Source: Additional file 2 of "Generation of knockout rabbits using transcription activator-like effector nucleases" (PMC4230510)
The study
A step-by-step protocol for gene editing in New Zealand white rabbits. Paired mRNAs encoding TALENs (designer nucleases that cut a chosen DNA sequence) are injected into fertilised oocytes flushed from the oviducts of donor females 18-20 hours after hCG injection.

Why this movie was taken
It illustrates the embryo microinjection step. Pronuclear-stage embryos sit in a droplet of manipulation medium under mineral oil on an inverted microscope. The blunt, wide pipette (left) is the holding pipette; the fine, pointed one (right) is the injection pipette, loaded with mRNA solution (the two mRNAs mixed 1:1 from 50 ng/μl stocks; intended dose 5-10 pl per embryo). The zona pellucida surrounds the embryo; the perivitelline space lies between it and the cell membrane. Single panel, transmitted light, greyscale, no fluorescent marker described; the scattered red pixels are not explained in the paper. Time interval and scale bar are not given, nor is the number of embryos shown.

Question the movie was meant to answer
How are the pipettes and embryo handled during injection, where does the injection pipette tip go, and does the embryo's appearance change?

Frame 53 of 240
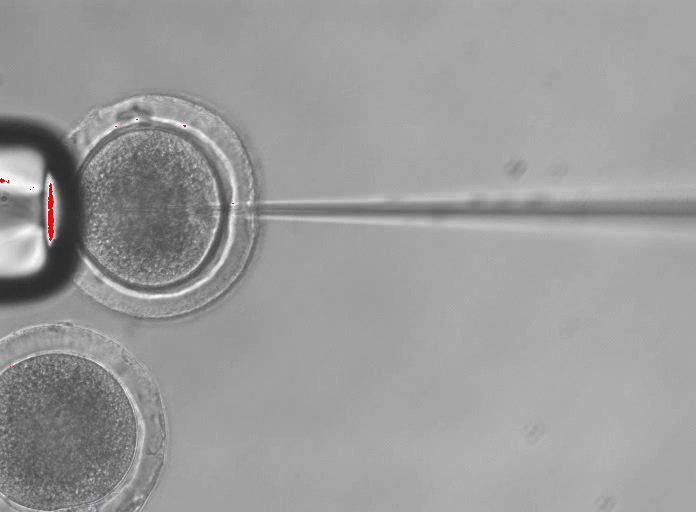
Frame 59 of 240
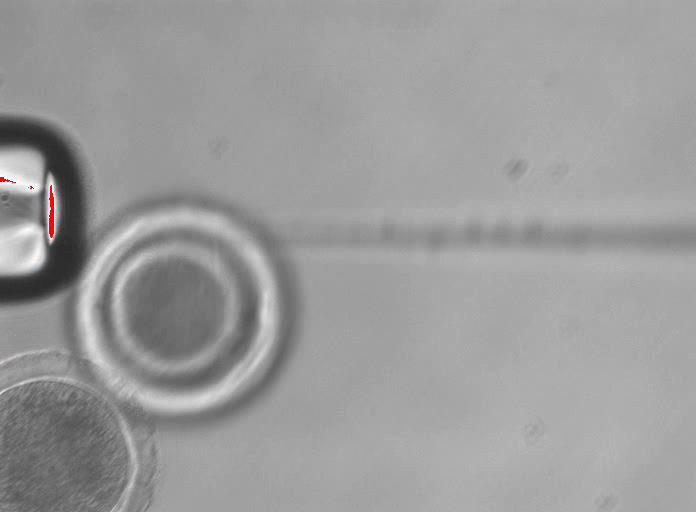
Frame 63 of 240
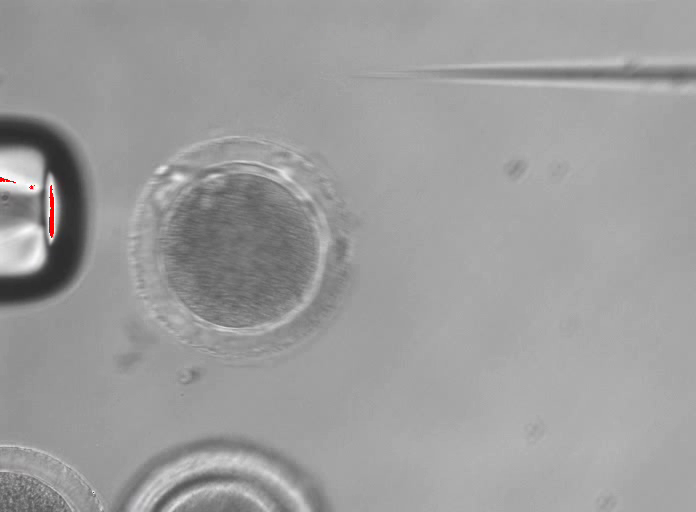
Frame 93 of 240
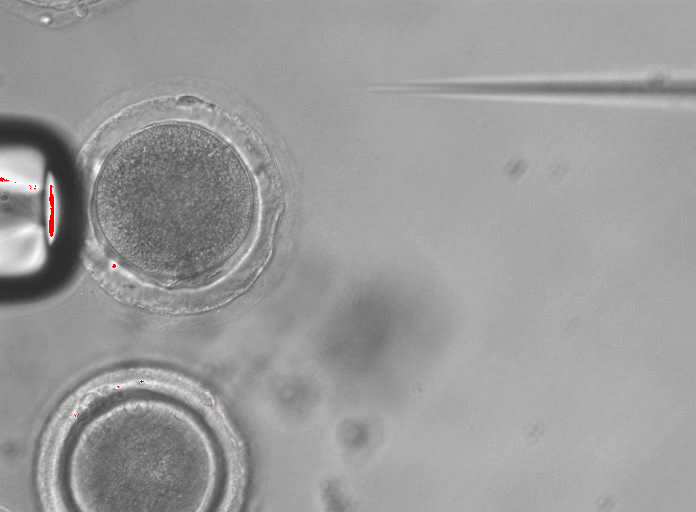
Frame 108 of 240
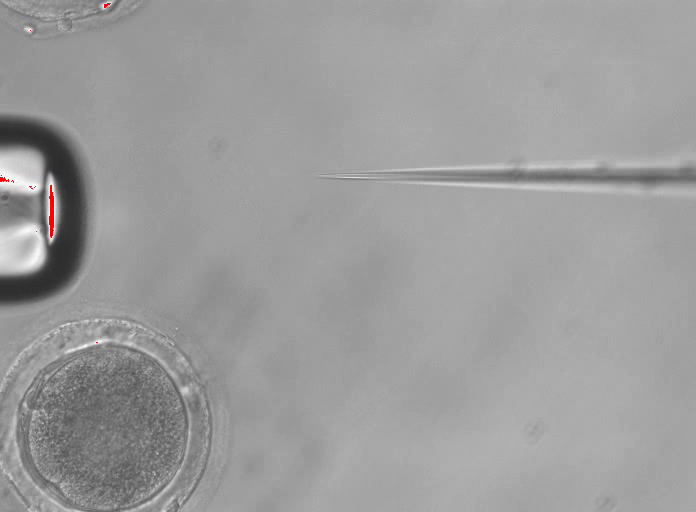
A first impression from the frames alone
A rounded body sits at the margin of the twice-entered zygote, close to where the entry site should have rolled. Seen: at frame 89 a grey rounded body bulges between cell and zona, away from the clear polar-body material. That material moved from the pipette side to an upper position, a clockwise turn of roughly 45 degrees (by eye). Since cell and zona turn together in this film, the needle entry site should have moved to the lower needle-side margin, and the body lies near there (within about 15 degrees). No comparable body was noted there during injection. Inference: it could be a small cytoplasmic bleb pushed through the wound after two passages, which would qualify the earlier reading of no leak. The cell is strongly defocused and droplets float nearby, so an overlying droplet or an inclusion in the zona is a serious alternative.

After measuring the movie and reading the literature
Supposed leak blob is probably a stray droplet
The small round body beside one twice-injected rabbit egg does not turn with the egg and looks like the stray droplets that appear at the same moment, so it is most likely a droplet lying over or under the egg rather than cell contents leaking from the needle wound.

What could not be tested comes first: no dye or focal series exists, so the body's height and composition are unknown; it leaves the field after frame 91; and no other double-entry release was available. All counts refer to one body on one zygote.

The question was whether this rounded body, seen after two needle passages, is cytoplasm pushed out through the wound. The body is real. It is visible in frames 88 to 91 at the lower needle-side margin, scoring 6.4 to 7.6 robust SD in 89 to 91, against at most 4.9 in five other releases. It is not seen in near-focus frames 82 to 86.

Anything held by the embryo must turn with it. The release sets the zygote rolling, and zona debris and polar bodies mark the roll. Four of four usable landmarks turn 16 to 17 degrees from frame 90 to 91, and the body 1. Over 89 to 91 the zygote turns 22 to 28 degrees, and the body's excess is 24 to 30 degrees, never zero or less in 5,000 draws with position errors. The step from 89 to 90 alone is not decisive (8 percent). In frame 90 the body overlies the cell rather than the gap.

The first reader's match to the entry site, about 15 degrees in frame 89, is reproduced with a direct roll estimate of 38 degrees. That estimate is weak: stepwise correlation through the blurred frames does not reproduce it. If right, the body has moved to the site's other side by frame 91.

What is it? In frame 88 the body has a saturated core inside a dark ring. That signature occurs in 0 of 159 bright spots in the other 238 frames, and otherwise only in free droplets in frames 88 and 89; bright spots on the zona in 89 lack it. The body first shows when the droplets do. The holding pipette's interior changes then, so the droplets may come from it, which is inference.

Against this reading, the body travels with the zygote more than with a large free droplet, so it must sit close to it, and it loses its bright core after frame 88. A loose cytoplasmic fragment sliding in the gap is not strictly excluded; about 5 percent.

The paper describes slight swelling, and the passages read and all four figures show no such body. Leakage into the perivitelline space is already described for lysed mouse zygotes (PMC6526459).

Conclusion: a droplet over or under the embryo, about 87 percent. It is no evidence of a leak, though blur and loss from view mean a leak is not disproved.

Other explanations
1. Cytoplasmic bleb attached at the wound: about 2%. It should turn with polar bodies and zona; it does not. No body is seen at the needle site on withdrawal in frames 85-86, only the dimple. For it: roughly 15 deg from the predicted site in frame 89.

2. Loose cytoplasmic fragment sliding in the perivitelline space: about 6%. Escapes the roll test and would explain travel with the zygote. Against: saturated core with dark ring in frame 88, timing, overlap with the cell in frame 90.

3. Inclusion in or on the zona, or attached debris: about 2%. Zona marks turn, the body does not.

4. Polar body: about 1%. The clear polar-body material is tracked separately, about 113 to 82 deg in 89-91.

5. Pure defocus artefact: about 2%. It persists over four frames of changing focus and is absent from 5 of 5 other releases scored, some equally blurred.

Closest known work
PMC6526459 (opened by passages): mouse zygote cytoplasmic injection protocol. Its Fig 3h legend describes embryos lysed after injection with cytoplasmic content leaking into the perivitelline space. Same: the outcome the first reader proposed. Different: those embryos lysed; here the zygote stays intact and the body is not tied to it. Nothing biological is left as new.

PMC8446388 (opened by passages): mouse piezo mRNA injection under mineral oil; nothing on blebs or stray droplets in the returned passages.

PMC8175685 (not opened; search results): automated mouse zygote rotation and injection; related by rotation only.

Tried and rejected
Bleb at the entry site: rejected, the body does not co-rotate.

Entry-site mapping: only weakly determined. The direct 86-89 roll agrees between zona and cell bands, but stepwise correlation through blurred frames 86-88 does not reproduce it, so the case does not rest on it.

Following the body after frame 91: out of field from 92; at 108 a second zygote appears to overlap this one.

Other movie as control: no embryos. Focal series or membrane dye: not available.

Correction: the first count of five droplets in frame 88 included the body itself; free droplets passing there number four.

